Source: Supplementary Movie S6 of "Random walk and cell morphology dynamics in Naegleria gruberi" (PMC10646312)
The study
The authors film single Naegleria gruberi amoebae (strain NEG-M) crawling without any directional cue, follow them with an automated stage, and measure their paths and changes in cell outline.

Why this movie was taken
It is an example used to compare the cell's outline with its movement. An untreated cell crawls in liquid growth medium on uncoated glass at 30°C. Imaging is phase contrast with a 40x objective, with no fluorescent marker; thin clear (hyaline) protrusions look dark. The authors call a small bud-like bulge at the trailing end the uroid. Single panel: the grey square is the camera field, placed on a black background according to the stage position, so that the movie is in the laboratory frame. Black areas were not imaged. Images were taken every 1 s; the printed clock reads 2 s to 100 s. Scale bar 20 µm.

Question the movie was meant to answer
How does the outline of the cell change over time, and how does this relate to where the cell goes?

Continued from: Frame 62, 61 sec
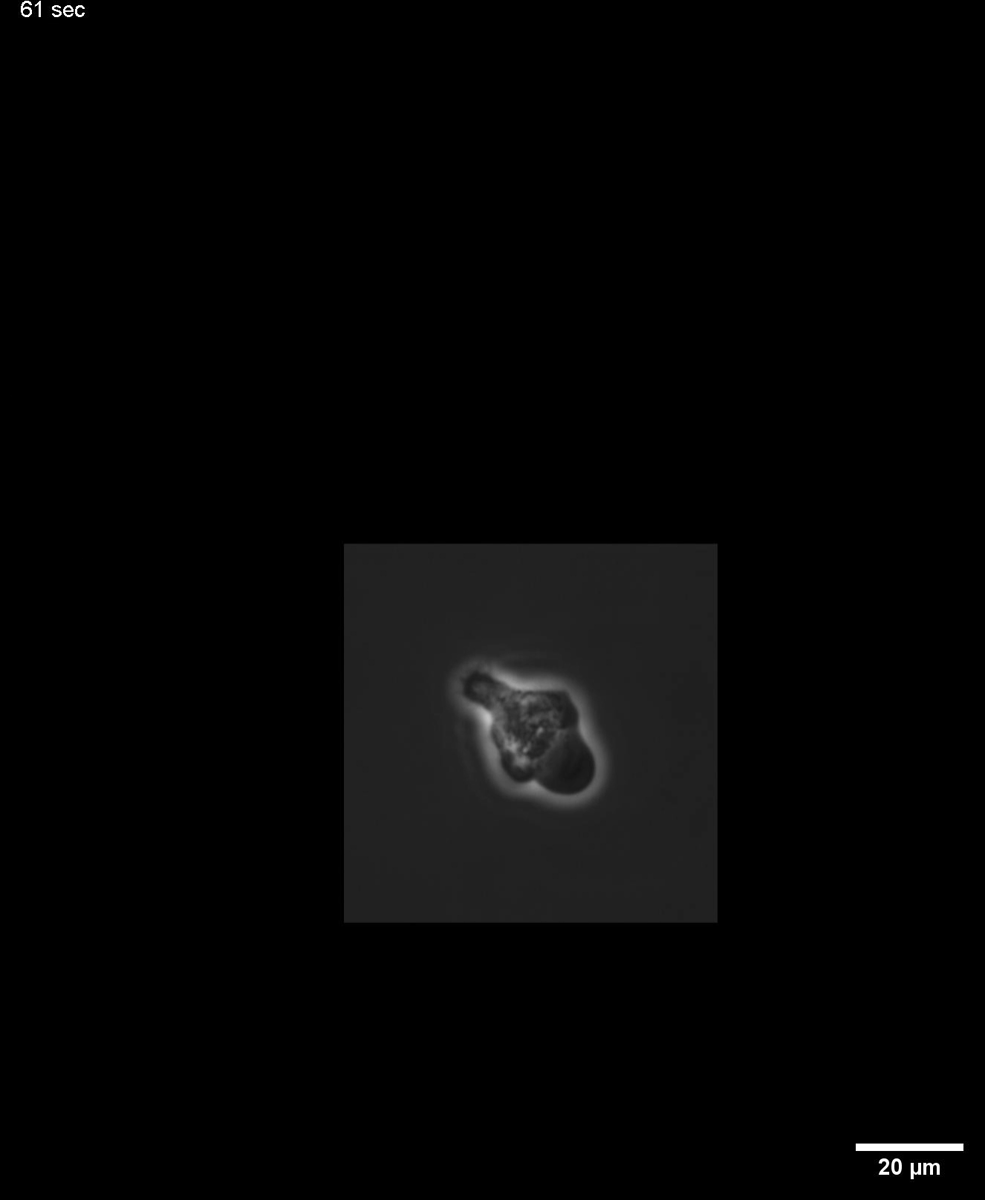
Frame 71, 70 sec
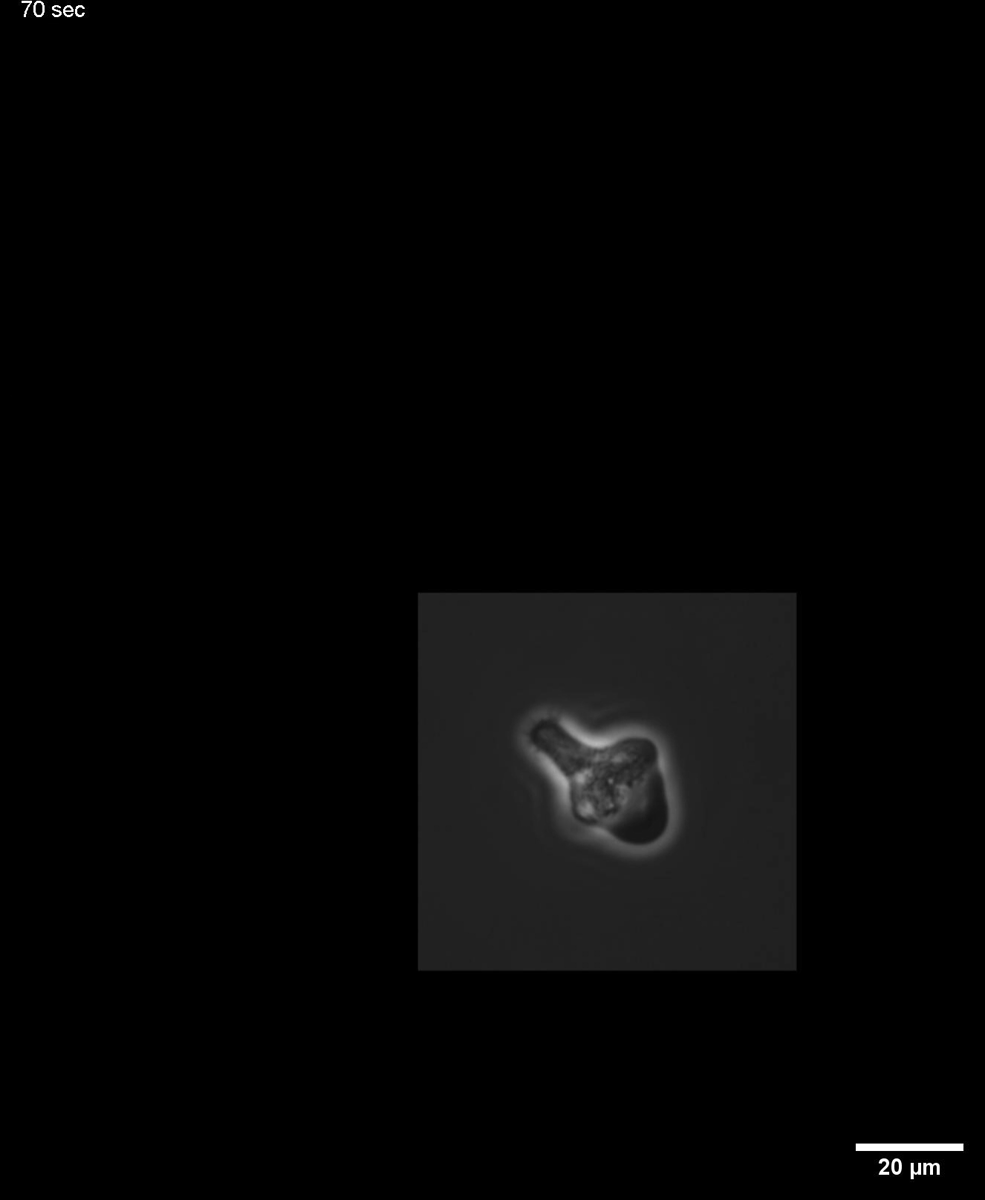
The amoeba repeats the earlier cycle of streamlining, turning sideways and restoring its course. Until 64 s, the lobe that opened at 61 s acts as the only outlet: the body empties into it, both shoulders disappear, and the cell lengthens to about 32 µm. The nose then stalls on the glass. By 66 s clear cytoplasm swells along one flank instead, and by 67–68 s a lobe points sideways from it. Granules enter this lobe, and by 70 s a broad hyaline front has opened between it and the old nose, back near the original heading. This sideways lobe therefore leaves hardly any turn.

At 64 s granules have crossed the curved boundary seen earlier, while another arc lies inside the cap. Successive old cortices that break down would explain this, although folds or actin-rich layers remain possible.

The tail still advances at about 1.7 µm/s during the stall, again consistent with active rear contraction. The uroid bud dissolves as the rear widens into a cylindrical tail.

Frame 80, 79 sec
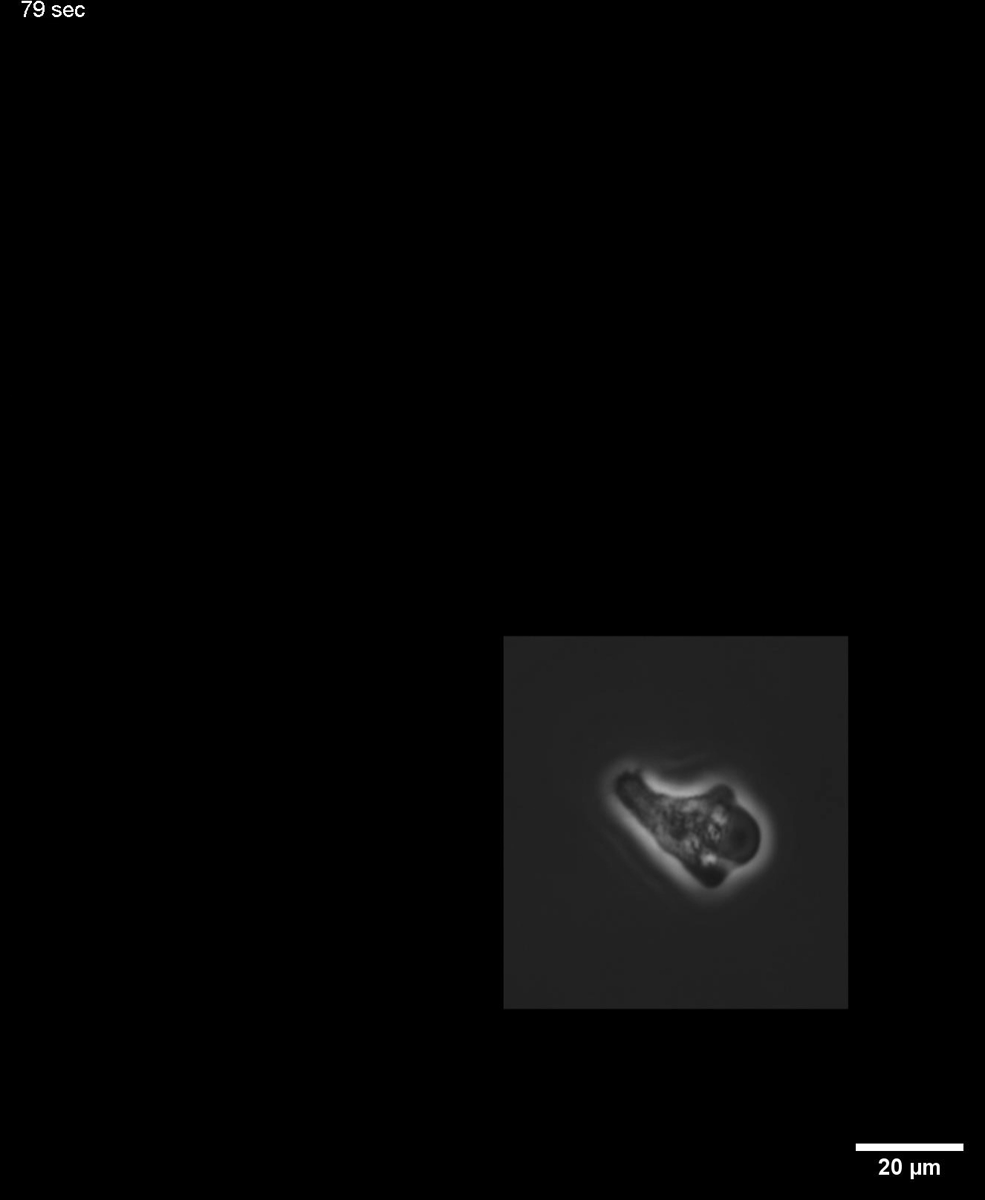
The amoeba again advances by letting a new pseudopod open between two rivals, as at 24, 37 and 61 s, so this looks like a recurring way for it to settle a split front. The broad front of 70 s became a narrow lobe that granules were entering by 72 s. At 73 s a round hyaline lobe burst from its side, gaining nearly 4 µm in a second, then widened into the leading cap. By 76 s this front carried two clear bulges with a cleft between them. Clear cytoplasm bridged them at 78 s, and at 79 s a single lobe swelled from the middle while both neighbours stayed fixed on the glass. Probably the stalled lobes had rebuilt a stiff cortex, leaving the zone between them weakest, although renewed actin assembly there would fit too.

The tail still advances at about 2 µm/s, so the cell stays about 30 µm long and hardly turns. The cylindrical tail now tapers smoothly into the body, with no necked uroid.

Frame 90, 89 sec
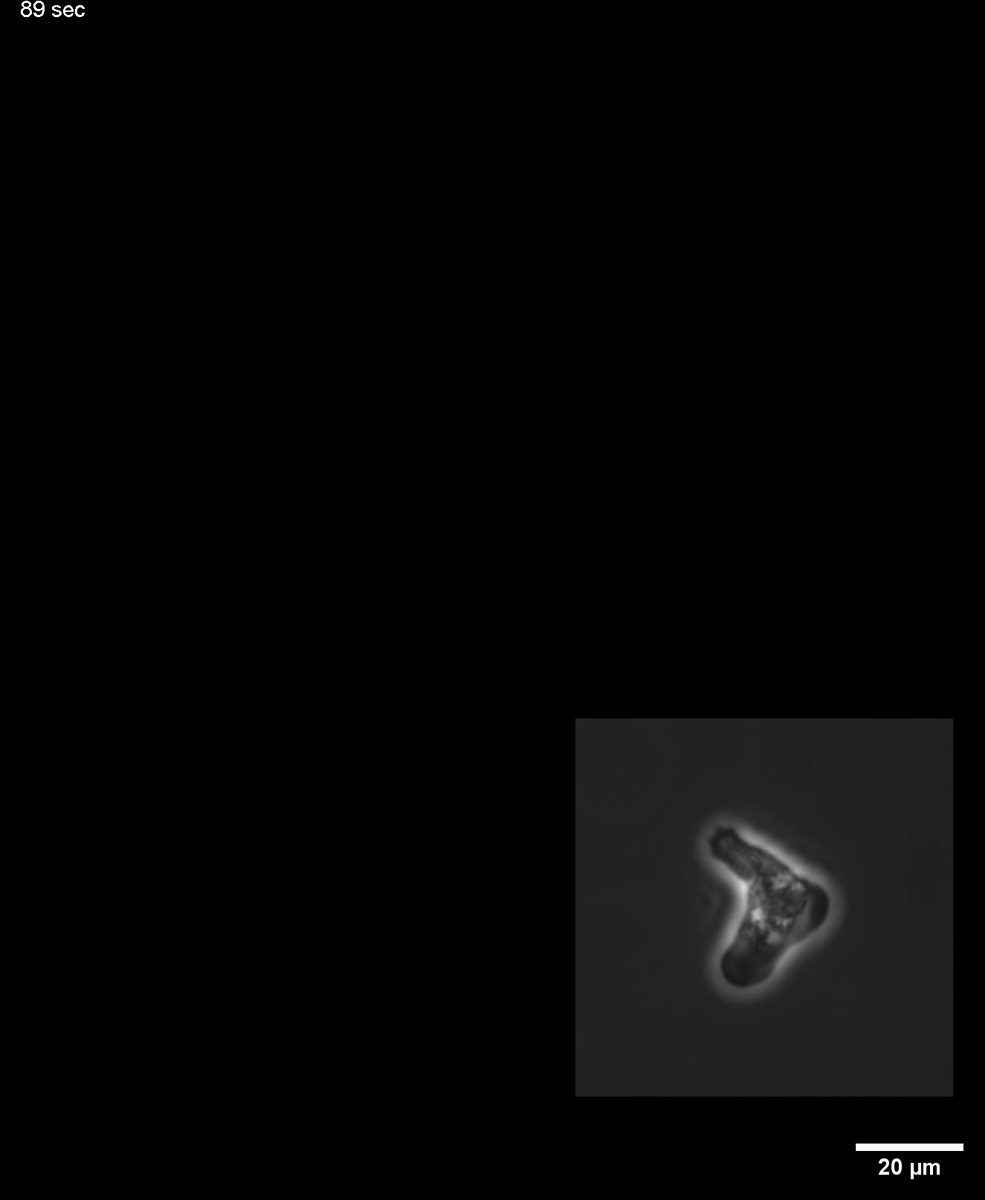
The amoeba makes its sharpest turn so far, then opens a second front that could undo it. The lobe that opened between two rivals at 79 s did not keep the cell on course, which weakens the earlier suggestion. By 81–82 s its clear cytoplasm had swung to one side, and by 84 s it was the sole outlet, extending at roughly 3–4 µm/s. Granules streamed in, both old shoulders were absorbed, and the body bent into an arc. By 86–87 s the pseudopod curved almost perpendicular to the tail axis, and its advance slowed.

At 87 s the outer side of the bend became angular, and by 89 s a hyaline cap had swelled there, separated from the granules by a curved boundary. It lies in line with the tail, which kept moving at about 2 µm/s along its old heading. Rear contraction may push contents against that bend, though locally renewed actin assembly could equally place it. Both fronts still contain clear cytoplasm, so the contest is unresolved.

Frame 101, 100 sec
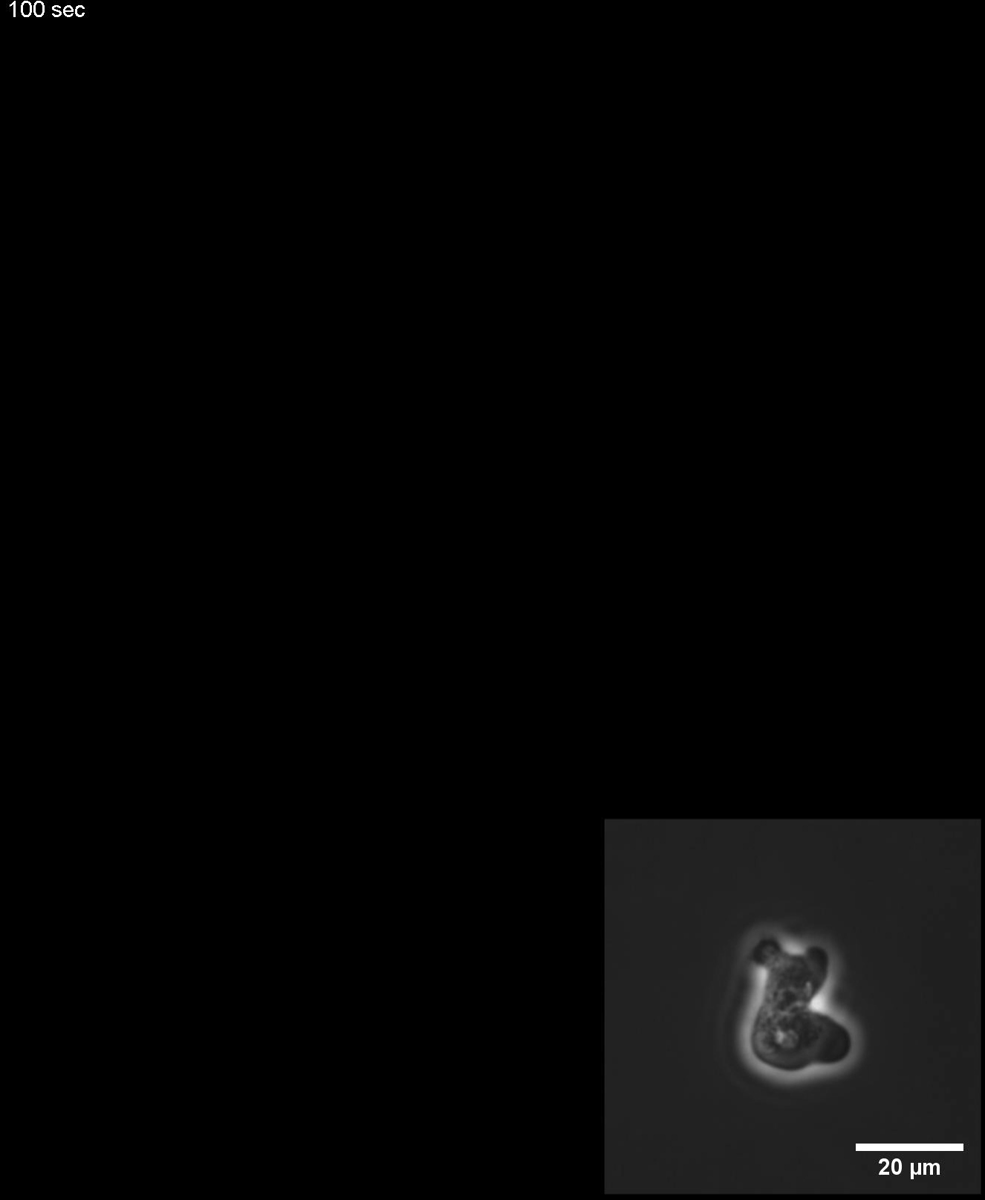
The amoeba resolves the contest for the perpendicular pseudopod, so the bend front does not undo the turn. Granules fill the bend cap by 91 s as two clear lobes swell at the opposing front. A small lobe then opens between these two, leads by 93 s and leaves both behind as granules fill them, the same way earlier split fronts were settled. The bend front also renews with a hyaline lobe at 92–94 s. From 94 s the perpendicular lobe advances at about 2–3 µm/s and granules follow, while its rival stays nearly fixed on the glass, narrows into a finger and is drawn inward beside the uroid by 100 s.

The tail, still averaging about 2 µm/s, swings onto the new course and shortens into a necked bud. It therefore follows the winning front, which weakens the idea that rear thrust alone chooses the outlet.

Between 98 and 100 s the nose stalls while a new lobe bursts about 7 µm sideways, roughly toward the pre-turn heading. Local cortical weakening or actin assembly could place it. An outline bulge thus predicts heading only if growth and granule flow persist; the movie ends before this one is tested.

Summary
This Naegleria amoeba crawls by repeatedly opening clear, granule-free pseudopods, filling them with granular cytoplasm and retracting its tail. Actin assembly and myosin-driven pressure probably power this, but neither is visible here. From 2 to 100 s the tail moves about 190 µm in net distance, close to 2 µm/s, despite constant changes at the front. The path is efficient but not straight: it curves slowly by almost 40° to one side from about 24 to 76 s, then swings back by almost 50° and ends near its first heading.

When the front splits, the cell most often opens a new lobe between the rivals (5, 24, 37, 61, 79 and 92–93 s); otherwise one lobe replaces another (26–34 s). Losing lobes usually stay nearly fixed on the glass, fill with granules and are absorbed. With a single outlet the cell streamlines to about 37 µm (by 42 s); when the front stalls (43–46 s) the advancing tail compacts it to about 31 µm. The sharpest turn starts at 81–84 s, and a rival front at the bend is defeated between 94 and 100 s. The uroid bud forms and dissolves repeatedly.

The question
The movie answers this partly. The outline changes every few seconds: lobes bulge, split, merge and shrink to shoulders, while the tail alternates between a slender or cylindrical form and a necked bud. The side on which the front grows matches the body's heading at that moment and 2 s later (correlation about 0.5 once the slow curve is removed), but not 6 s later (about 0). Part of the match is automatic, because growth shifts the cell's centre. A bulge alone is thus a short-lived guide: the flank lobe of 44–45 s came with a turn of about 10°, that of 67–68 s with almost none. A lobe steers the cell when it keeps growing, receives granules and outlasts its rivals, as at 26–28 s and 84–98 s. Granule entry alone is not enough, because losing lobes fill too. Alternating lobes partly cancel, so the path is smoother than the outline, but small leftovers to the same side add up to the slow curve. One cell cannot establish how general this is, and the lobe at 100 s remains untested.

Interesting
1. The tail keeps moving at roughly 2 µm/s while the nose stalls (43–46 s; about 1.7 µm/s near 66 s). This could mean that the rear contracts actively and is not merely towed; Naegleria's extracted actin networks do contract, apparently through myosin II (PMC12139777). Confidence is moderate, because side lobes were still drawing in cytoplasm. Inhibiting myosin II while measuring traction forces would test this.

2. Curved boundaries separate new clear lobes from granules (53, 61, 64 and 89 s). They could be old cortex left behind by bleb-like detachment, or an actin meshwork or fold. In other work, rounded Naegleria protrusions on glass were actin-free, with actin arcs a few microns behind (PMC13598255), which fits the first reading. Confidence is low to moderate in phase contrast. Live actin imaging was reported as not yet possible in Naegleria, so filming a cell and then fixing and staining it for actin would be the direct test.

3. New lobes open between two rivals at least six times. Stalled lobes might rebuild stiff cortex, leaving the gap weakest, and this would tend to hold the cell near the middle course. Confidence is moderate for the pattern and low for the cause: the cases were judged by eye, and the one at 79 s swung into the sharpest turn. Mapping lobe birth sites across many cells against random placement would test it.

